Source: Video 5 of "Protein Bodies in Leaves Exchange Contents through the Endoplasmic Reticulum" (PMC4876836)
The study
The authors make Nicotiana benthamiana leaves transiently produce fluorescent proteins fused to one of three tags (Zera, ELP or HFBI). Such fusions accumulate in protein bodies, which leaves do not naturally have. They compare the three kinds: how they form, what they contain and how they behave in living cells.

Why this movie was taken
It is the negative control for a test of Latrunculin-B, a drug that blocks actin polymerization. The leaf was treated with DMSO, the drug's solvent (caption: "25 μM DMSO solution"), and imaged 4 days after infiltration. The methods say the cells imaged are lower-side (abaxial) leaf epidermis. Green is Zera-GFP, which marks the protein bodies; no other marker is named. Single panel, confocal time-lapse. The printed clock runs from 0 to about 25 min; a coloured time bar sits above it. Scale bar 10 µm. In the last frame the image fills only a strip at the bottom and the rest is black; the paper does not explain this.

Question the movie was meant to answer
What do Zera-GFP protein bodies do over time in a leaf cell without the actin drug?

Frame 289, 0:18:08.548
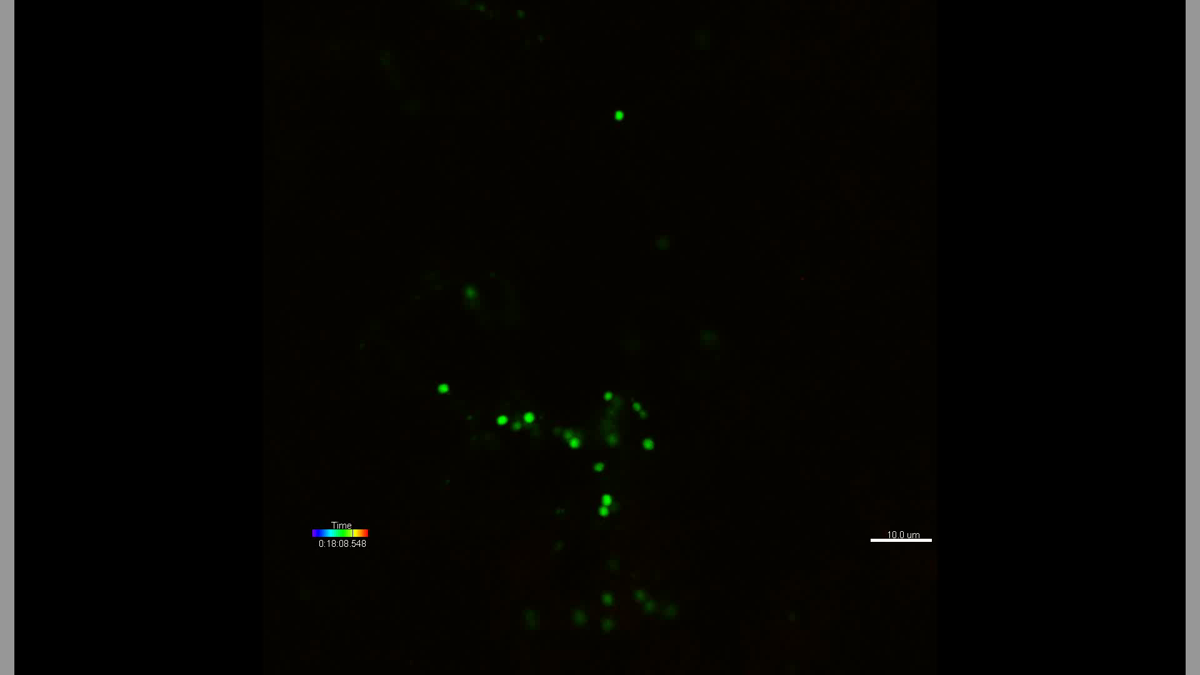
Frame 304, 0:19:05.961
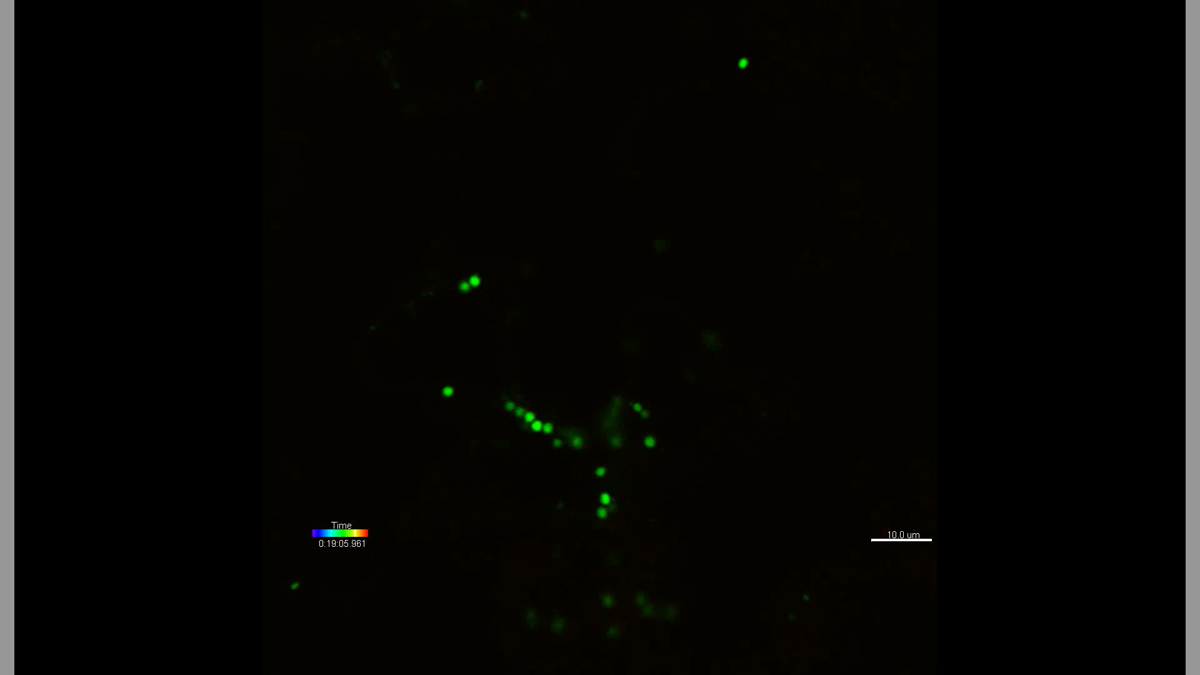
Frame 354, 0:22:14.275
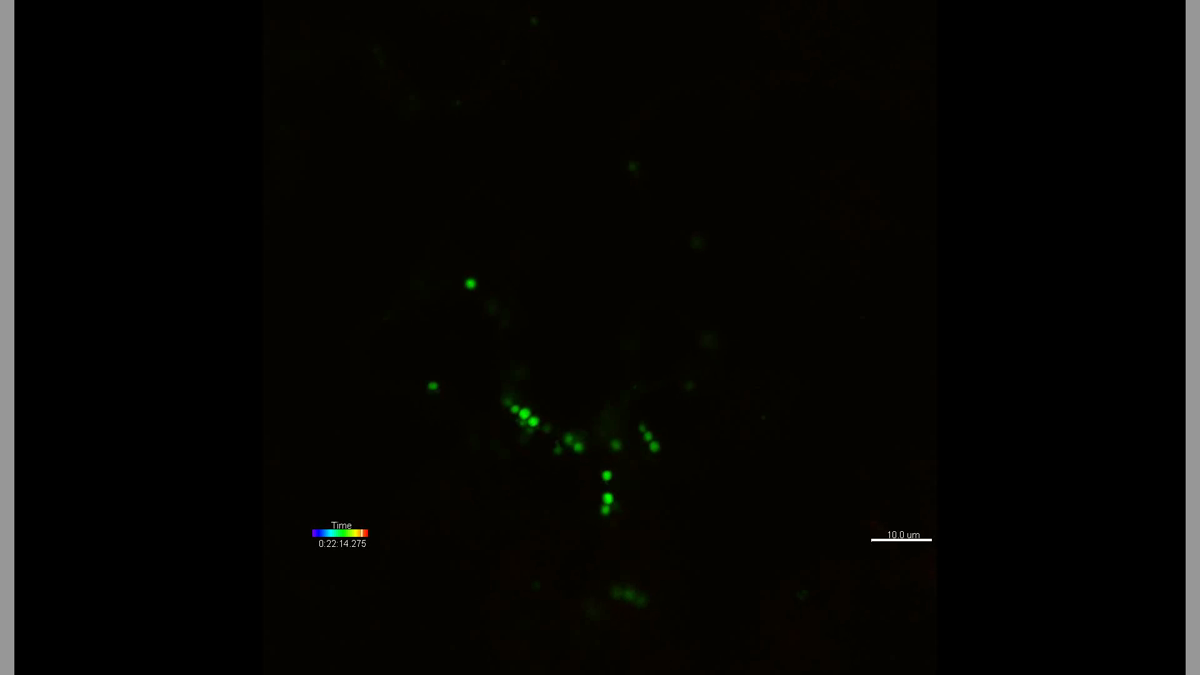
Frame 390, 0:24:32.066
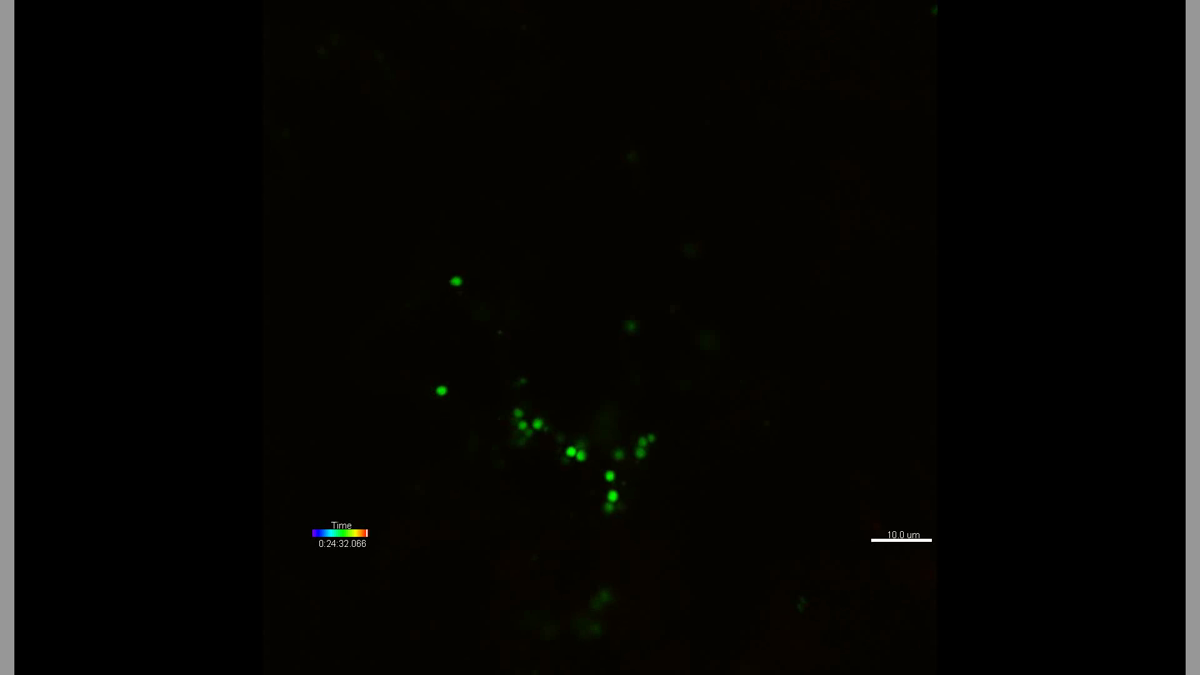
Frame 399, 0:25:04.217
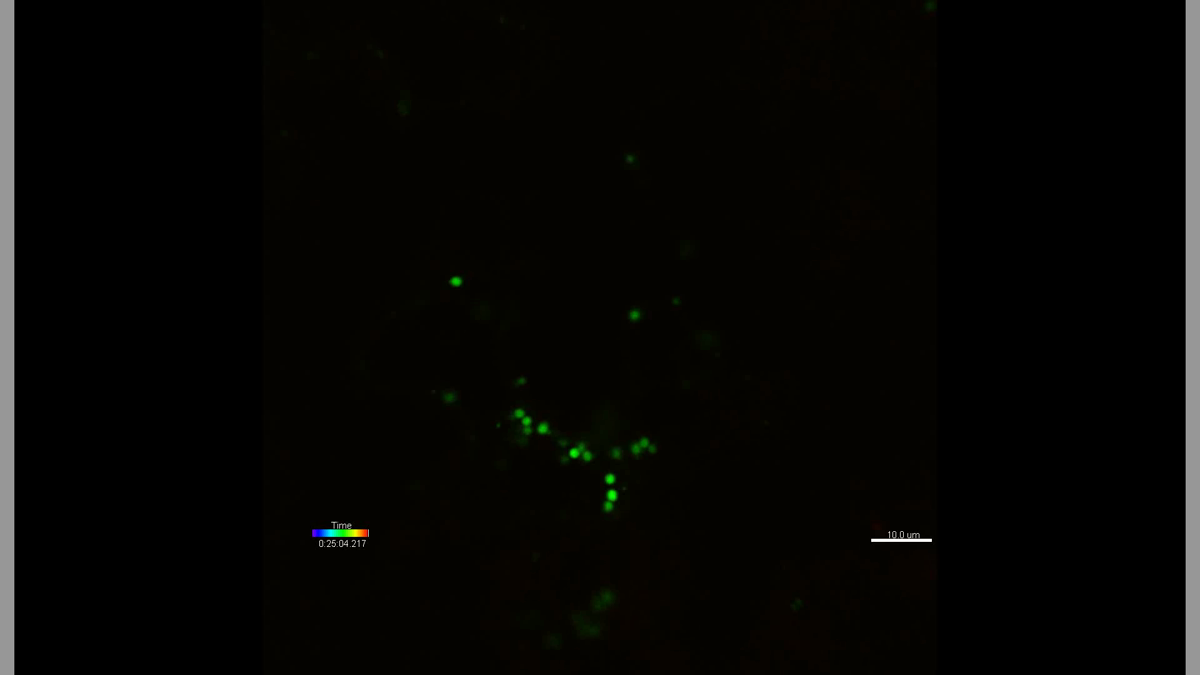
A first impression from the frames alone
A quiet row of three protein bodies shortens slowly and steadily without merging. The notes call this trio nearly still, but the close-ups suggest slow, one-way shortening. By eye, the upper gap falls from roughly 4.5 µm around 19:06 to about 3.7 µm around 22:14 and about 2.7 µm by 25:04. The lower gap tightens from about 2.3 to 1.7 µm. The trend is nearly monotonic at well under 0.01 µm/s, far slower than the stop-and-go runs. The right-hand file also becomes more compact between about 20:06 and 23:42. Inference: this may be a separate, slow gathering process, such as a shortening ER tubule between bodies, zippering of ER-derived membranes or a slowly contracting cytoplasmic strand. Tilting of the row in depth could give the same projected shortening.

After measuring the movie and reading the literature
Three protein bodies draw together within crowding cluster
In one untreated leaf cell, a row of three artificial protein bodies really does shorten over seven minutes, in uneven steps rather than smoothly, while the five neighbouring bodies that could be followed crowd together too; what pulls them is untested.

What cannot be settled comes first: there is one row in one cell, one focal plane, no ER marker and no second untreated movie among those opened. Cause is therefore untested.

Leaf cells making Zera-GFP hold bright protein bodies that wander. The first reader saw a quiet row of three shorten slowly and steadily without merging and suggested a separate gathering process.

The shortening is seen. Fitted in every frame, the upper gap falls from 5.6 to 2.65 µm between frames 289 and 399 and the row from 7.35 to 4.45 µm. In two Latrunculin-B movies, 0 of 44 neighbouring pairs change by more than 0.36 µm over seven minutes. The bodies stay separate.

Steady and one-way are not supported. The upper gap moves in bouts at -0.021 to +0.007 µm/s and rebounds to 3.9 µm before a last abrupt drop. The lower gap first opens from 1.7 to 2.8 µm, re-closes, and then sits at 1.9 µm. In the right-hand file the two small bodies keep their spacing while a larger one approaches.

The row is not alone. The eight bodies followed throughout shrink from 6.94 to 5.19 µm in radius of gyration, and the five outside the row shrink too. Independent random walks reached the eight-body value in 0 of 4000 runs and the five-body value in about 1%. That favours a shared crowding episode, and made me lower my first judgement of mere jostling. It remains one event, picked after the fact. Against it, the upper gap alone is only borderline by random walk (4-5%), the preceding window is mixed, and other pairs separate by about 2 µm or more.

Depth is a partial worry: the top body brightens and broadens as the gap closes. Tilt alone would need about 5 µm of added depth between bodies that both stay sharp, so I think it contributes rather than explains.

The source paper uses this movie only to say that Zera bodies move and Latrunculin stops them, and models them as ER bulges pulled by myosin. Its Fig. 7 Zera cluster looks much the same at 15 and 120 minutes, so compaction is not general. The nearest paper, on ELP bodies, already described stop-and-go and oscillating movement, actin and myosin dependence, clustering and group movement to one area. New here are only the measurements.

Judgement: part of one cluster's crowding, an ordinary form of actin-dependent movement (inferred, about 60%); independent jostling 22%, depth 11%.

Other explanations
(1) Independent slow jostling that happened to shorten this row: 0.22. For: bouts, rebounds, gap-only null 4-5%, opposite changes elsewhere. Against: cluster-level null. (2) Depth change or tilt as the main cause, of the row or whole cluster: 0.11. For: top-body brightness and width follow the gap (rho -0.79, -0.81); compaction is mostly along y; several cluster bodies dim. Against: holding the upper gap at 5.6 µm needs about 4.9 µm extra depth at 2.65 µm (calculated), yet both bodies are bright and compact at the end while others blur; short-interval correlation is weak (rho -0.24). Optical section thickness was not found in the Methods passages read. (3) A process specific to the row (tube shortening, zippering): 0.05. For: bodies touch without merging. Against: lower gap first opens; no bridge seen in the upper gap except 23-26 grey levels near frame 354, though GFP would not mark an empty membrane. A strand contracting through the whole region is not separable from the best explanation. (4) Tracking, drift, codec or scaling artefact: 0.02; 0 of 44 control pairs show it.

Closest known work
Nearest: PMC3224952 (opened). ELP protein bodies in N. benthamiana epidermis move stop-and-go with near-static oscillation, depend on actin and myosin XI-K, are most often clustered; its movie S5 legend has slowly oscillating bodies and large numbers moving steadily towards one area. Same: organelle class, cell type, drug response, movement towards a place. Left as new: Zera instead of ELP, and measured gap and cluster compaction in one cell. PMC4876836 (source, opened): Zera bodies move, Latrunculin stops them; no distances. PMC7094074 (opened): ER tubules extend, retract and slide, usually near 0.3 µm/s, about 70 times the mean gap rate here; no protein bodies. PMC4033215 (opened): ER growth and shrinkage under myosin tails. PMC13680970 (opened): slow wiggling of mitochondria may partly depend on myosin. PMC5853478 (search abstract only): Golgi-ER tethering.

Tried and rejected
Simple centroids replaced by a joint saturated-Gaussian fit because bodies clip and overlap. Bridge search at high gain: none in the upper gap except weak signal near frame 354. Affine contraction of the cluster: partial fit only. My first reading, mere jostling at 0.75, was lowered after the cluster-level random-walk test came out against it. Earlier-window pair survey: few pairs, often lengthening. Duplicate frames: consecutive differences in frames 280-399 are all non-zero; frame 400 excluded. Bleaching: trio brightness does not fall together.

